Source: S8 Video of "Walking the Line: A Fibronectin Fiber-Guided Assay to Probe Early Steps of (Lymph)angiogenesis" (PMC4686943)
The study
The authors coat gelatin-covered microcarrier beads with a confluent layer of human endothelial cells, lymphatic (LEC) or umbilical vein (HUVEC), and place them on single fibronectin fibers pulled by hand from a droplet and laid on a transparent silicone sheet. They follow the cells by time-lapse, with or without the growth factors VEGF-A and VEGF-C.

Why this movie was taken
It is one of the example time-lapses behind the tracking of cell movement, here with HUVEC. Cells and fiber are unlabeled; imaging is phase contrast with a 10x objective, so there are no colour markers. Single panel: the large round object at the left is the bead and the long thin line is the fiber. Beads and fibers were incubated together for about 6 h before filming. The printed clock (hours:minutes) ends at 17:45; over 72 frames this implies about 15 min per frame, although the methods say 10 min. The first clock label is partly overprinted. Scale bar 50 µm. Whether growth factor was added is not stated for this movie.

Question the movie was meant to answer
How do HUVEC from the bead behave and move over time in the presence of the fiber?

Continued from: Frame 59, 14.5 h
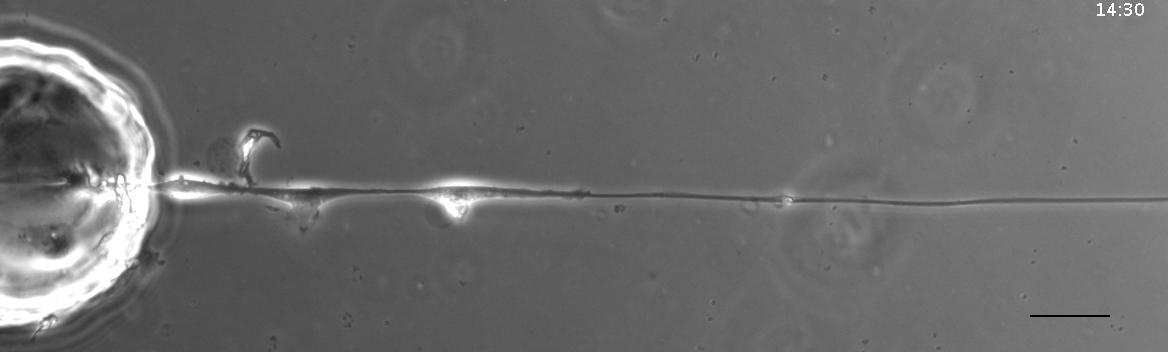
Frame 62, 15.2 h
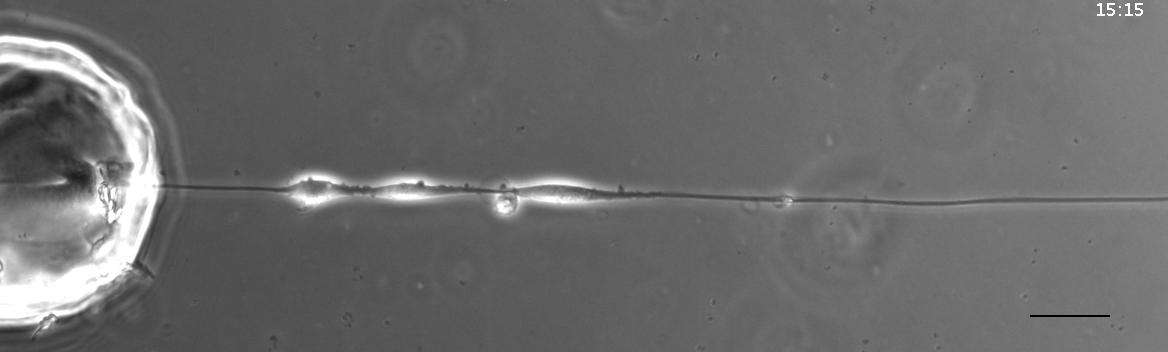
The bead monolayer has now released a second follower, and three endothelial cells move outward in single file along the fibronectin. The last cell clears the rim completely, leaving about 80 µm of thin, bare fiber behind it by 15.2 h. Its steady 25 µm per frame (about 100 µm/h) supports a separate cell over one long cell with two bulges. The first follower drops its off-fiber fan by 14.8 h and slims into a spindle, averaging about 90 µm/h but slowing as it nears the leader.

The leader's body slides ahead of the refractile clump into its leading process, leaving the clump trailing as rear cargo. Its body keeps pace with the first follower, about 95 µm ahead. Thick, beaded fiber between the cells suggests touching or overlapping processes, so contact may help polarize the train outward; shared track preference alone could also do this, and junctions are not resolved.

Debris lying across the fiber at 14.8 h does not visibly slow the cells, somewhat weakening obstruction as the cause of the leader's earlier turn.

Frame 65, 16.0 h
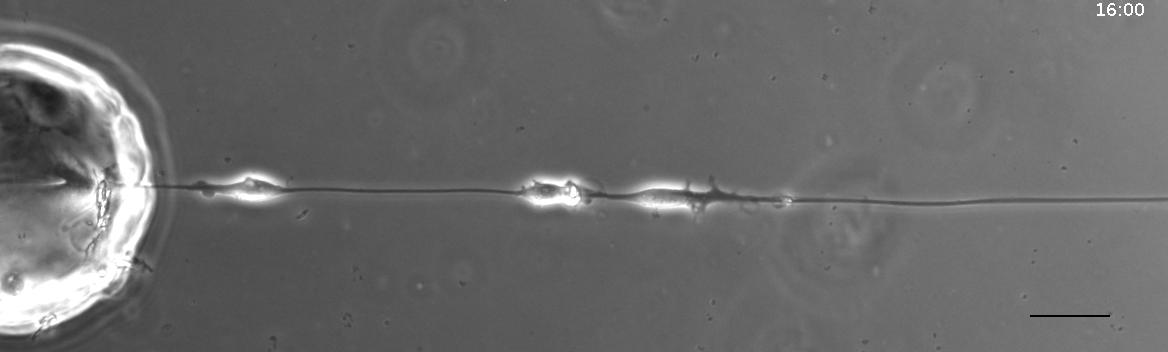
The single-file train breaks up as the last endothelial cell reverses toward the bead while the two ahead keep moving outward. Where the followers' beaded processes met, the second follower stalls and lengthens toward the rim by 15.5 h. By 15.8 h bare fiber separates the pair, and by 16.0 h its body has moved back about 35 µm in one frame, leaving some 190 µm between them. Contact followed by repolarization and separation fits contact inhibition of locomotion, with Rac activity probably shifting away from the contact. A spontaneous reversal remains possible. This weakens my idea that contact drives a coordinated outward train.

The first follower spreads a ragged fan off the fiber at 15.8 h, then gathers back onto the track, advancing about 45 µm in the last frame. The leader speeds up steadily to average about 90 µm/h, but the refractile clump stops behind it at 15.8 h and then lies against the follower's front. The cargo has probably detached from the leader and been picked up or pushed by the follower.

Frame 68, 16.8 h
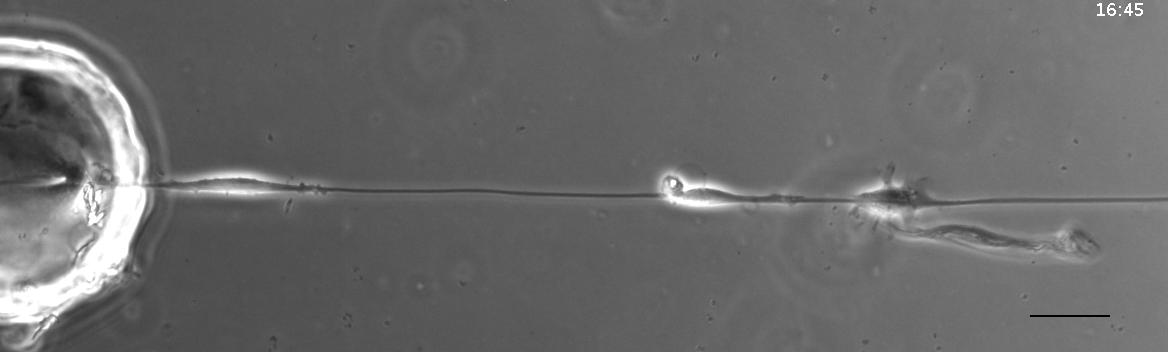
The two outward cells speed up after the follower behind them turned back. The leader draws in its rear by about 50 µm by 16.2 h while its tip gains nearly 40, becoming slightly more compact; both ends then keep advancing, for an average near 180 µm/h, the fastest travel so far. This fits rapid adhesion turnover with strong rear contraction. It crosses the marked spot where it had stalled at 6 to 7 h without slowing, so that spot is not in itself a barrier, and the bright fleck it had left there is no longer seen by 16.8 h, probably swept up. By then the cell is compact, with short projections off the fiber. The strip touching it lay free on the silicone at 16.5 h, so it is drifted debris rather than a protrusion.

The first follower averages about 120 µm/h as a slim spindle, but the gap ahead widens. It slides past the refractile clump, which ends at its rear as a sphere and is still carried along; the clump has changed carrier and looks like an adherent cell remnant.

The second follower's return stalls: its body shifts only about 10 µm beadward while it lengthens both ways to roughly 100 µm, its inner tip nearing the rim. Protrusion at both ends probably leaves it without a dominant front.

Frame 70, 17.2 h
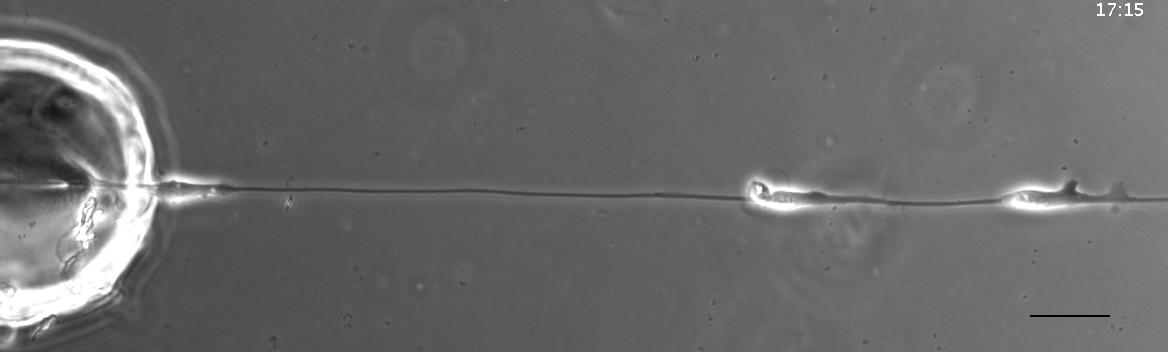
The second follower breaks its two-ended stall by releasing its outer end and pulling itself back to the bead. Until 17.0 h that end snaps in by about 80 µm while the inner end reaches the rim, gathering the body into a compact lens. Rear adhesions probably gave way under actomyosin tension, so the beadward front proved dominant. By 17.2 h the cell flattens against the rim and its outer end lengthens by about 18 µm. It probably touches the monolayer, but restored junctions are not shown. The bead edge shifts about 5 µm toward it and cell edges inside converge on the fiber, suggesting mutual traction.

The leader keeps its fast pace, near 185 µm/h, slimming as it sends short knobs off the fiber ahead. The strip beside it is gone by 17.0 h, supporting drifted debris. The first follower, still trailing the clump, averages about 110 µm/h, so the gap widens to roughly 155 µm: the cells migrate independently, not as a connected sprout.

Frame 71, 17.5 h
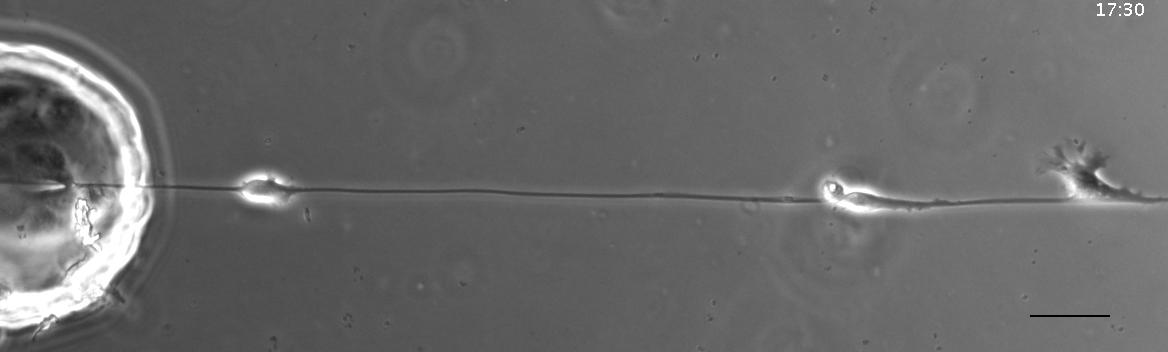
The second follower rebounds from the bead instead of rejoining it, reversing within one 15-minute interval. Its rim-facing end withdraws by about 57 µm and its outer end advances by about 40 µm, leaving a compact, rounded-up lens with bare fiber behind it. Beadward dominance at 17.0 h was therefore brief, and any contact made no lasting junction. Contact inhibition by the monolayer is plausible, with Rac activity moving to the outer end and actomyosin hauling in the inner one, but the short outer extension at 17.2 h could also mark a spontaneous switch. The converging cell edge just inside the rim is gone, consistent with released tension.

The leader flattens and spreads a ragged fan about 35 µm off the fiber while a taper still reaches outward along it. Its rear gains only about 30 µm, so traction is probably split between directions. The first follower, its clump still trailing, speeds up to about 185 µm/h, narrowing the gap by roughly 20 µm.

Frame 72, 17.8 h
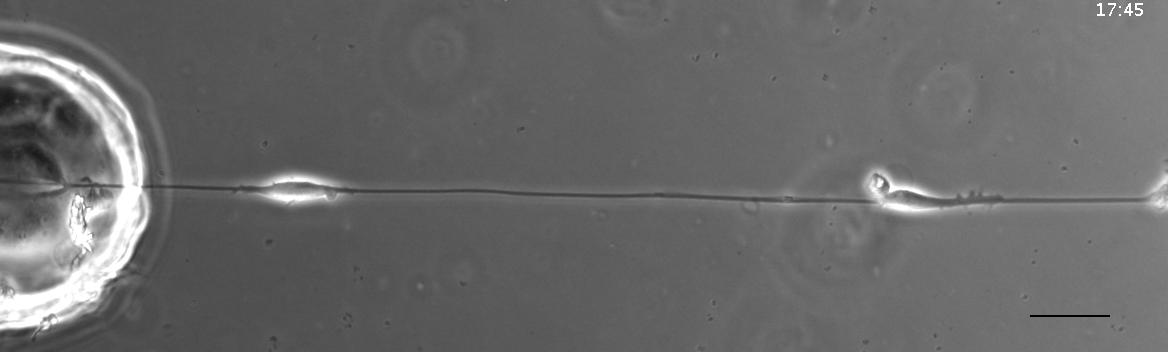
All three emigrated endothelial cells now move outward, still as separate individuals. The leader gives up its off-fiber fan and pulls its rear forward by roughly 50 µm, leaving only a bright, thick rear in view. As with its earlier excursion, the sideways feet probably yielded to actomyosin pull while the grip on fibronectin held; its front is out of view, so its polarity can only be inferred.

The first follower advances about 30 µm (near 120 µm/h), slower than in the last interval. Short knobs stud its leading taper, probably exploratory protrusions, and the clump still rides on its rear.

The second follower turns its rebound into outward migration: the compact lens flattens into a spindle, its outer end extending about 30 µm and its body moving about 20 µm while a thin tail lingers. Protrusion thus leads rear release.

The fiber reliably guides these HUVEC, but their direction stays reversible. Bare fiber separates them, so the movie ends with individual emigration rather than a connected sprout.

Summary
The fibronectin fiber gives endothelial cells one narrow adhesive track out of the bead monolayer. Movement probably depends on integrin grip, actin-driven protrusion and actomyosin release of the rear; none is labelled. One HUVEC left by about 0.5 h and moved outward in stretch-and-release bursts. It nearly stalled at 6.0–7.0 h, some 400 µm from the rim, with processes reaching both ways, and reversed by 8.8 h. It came back at up to about 100 µm/h, more smoothly by 11.0 h, and turned outward again by 12.8–13.0 h before its body reached the rim. It left small deposits on the fiber at 5.2 h and about 9.8 h, no longer seen once cells had passed over them again. Two followers emerged from about 13.8 h, and by 15.2 h three cells moved in single file. The last then turned back, reached the rim at 17.0–17.2 h and rebounded. By 17.75 h all three appeared outward-bound and widely separated.

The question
The movie answers the question partly. HUVEC leave the bead along the fiber, elongate on it and stay guided by it: sideways fans at 11.8, 14.5 and 15.8 h ended with the cell back on the track, and the one at 17.5 h was gone as the leader left the view. Movement is intermittent and reversible, from near stall (7.0 h) to roughly 180 µm/h (16.8 h). Emigration was solitary for over 13 h, apart from one bead-cell process that probably advanced and withdrew (8.0–10.0 h), then briefly a file (15.2 h), and ended as separate cells (17.8 h), with no lasting sprout shown. Such reversals are not universal: a companion HUVEC movie (S9) shows a file of cells progressing outward. One bead and three cells, with no fiber-free control and growth factor status unstated, cannot show what the fiber or VEGF contributes, or how typical this is. Junctions and molecular polarity are not visible.

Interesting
1. Some reversals may follow contact. The second follower turned at 15.5–16.0 h after processes met, then rebounded from the rim at 17.5 h. This could be contact inhibition of locomotion between cells that normally form junctions. Neural crest cells on fibronectin lines repolarize fully after collisions, but those are head-to-head (PMC3773336), whereas here a front met a rear. The leader's own turn near the bead began before the follower's wedge appeared, so contact there is unproven. Confidence is moderate to low for the first, low for the rebound. Test: image VE-cadherin and a Rac sensor, block VE-cadherin, and compare turn rates with isolated cells.

2. The leader stalled beside a faint mark already on the fiber at 0.0 h, and reversed about 60 µm beyond it. A local change in fiber adhesion or stiffness could have weakened its polarity, yet the leader itself later crossed the site near its top speed (16.2–16.5 h), and the first follower passed too. Confidence is low. Test: label fibronectin, map fiber stiffness and place defects deliberately.

3. The refractile clump rode on the leader for about 15 h, then passed to the first follower at 15.8–16.8 h. It may be an adherent cell remnant transferred between cells. Confidence in the transfer is fairly high, in its identity low. Test: use membrane, nuclear and annexin V labels.

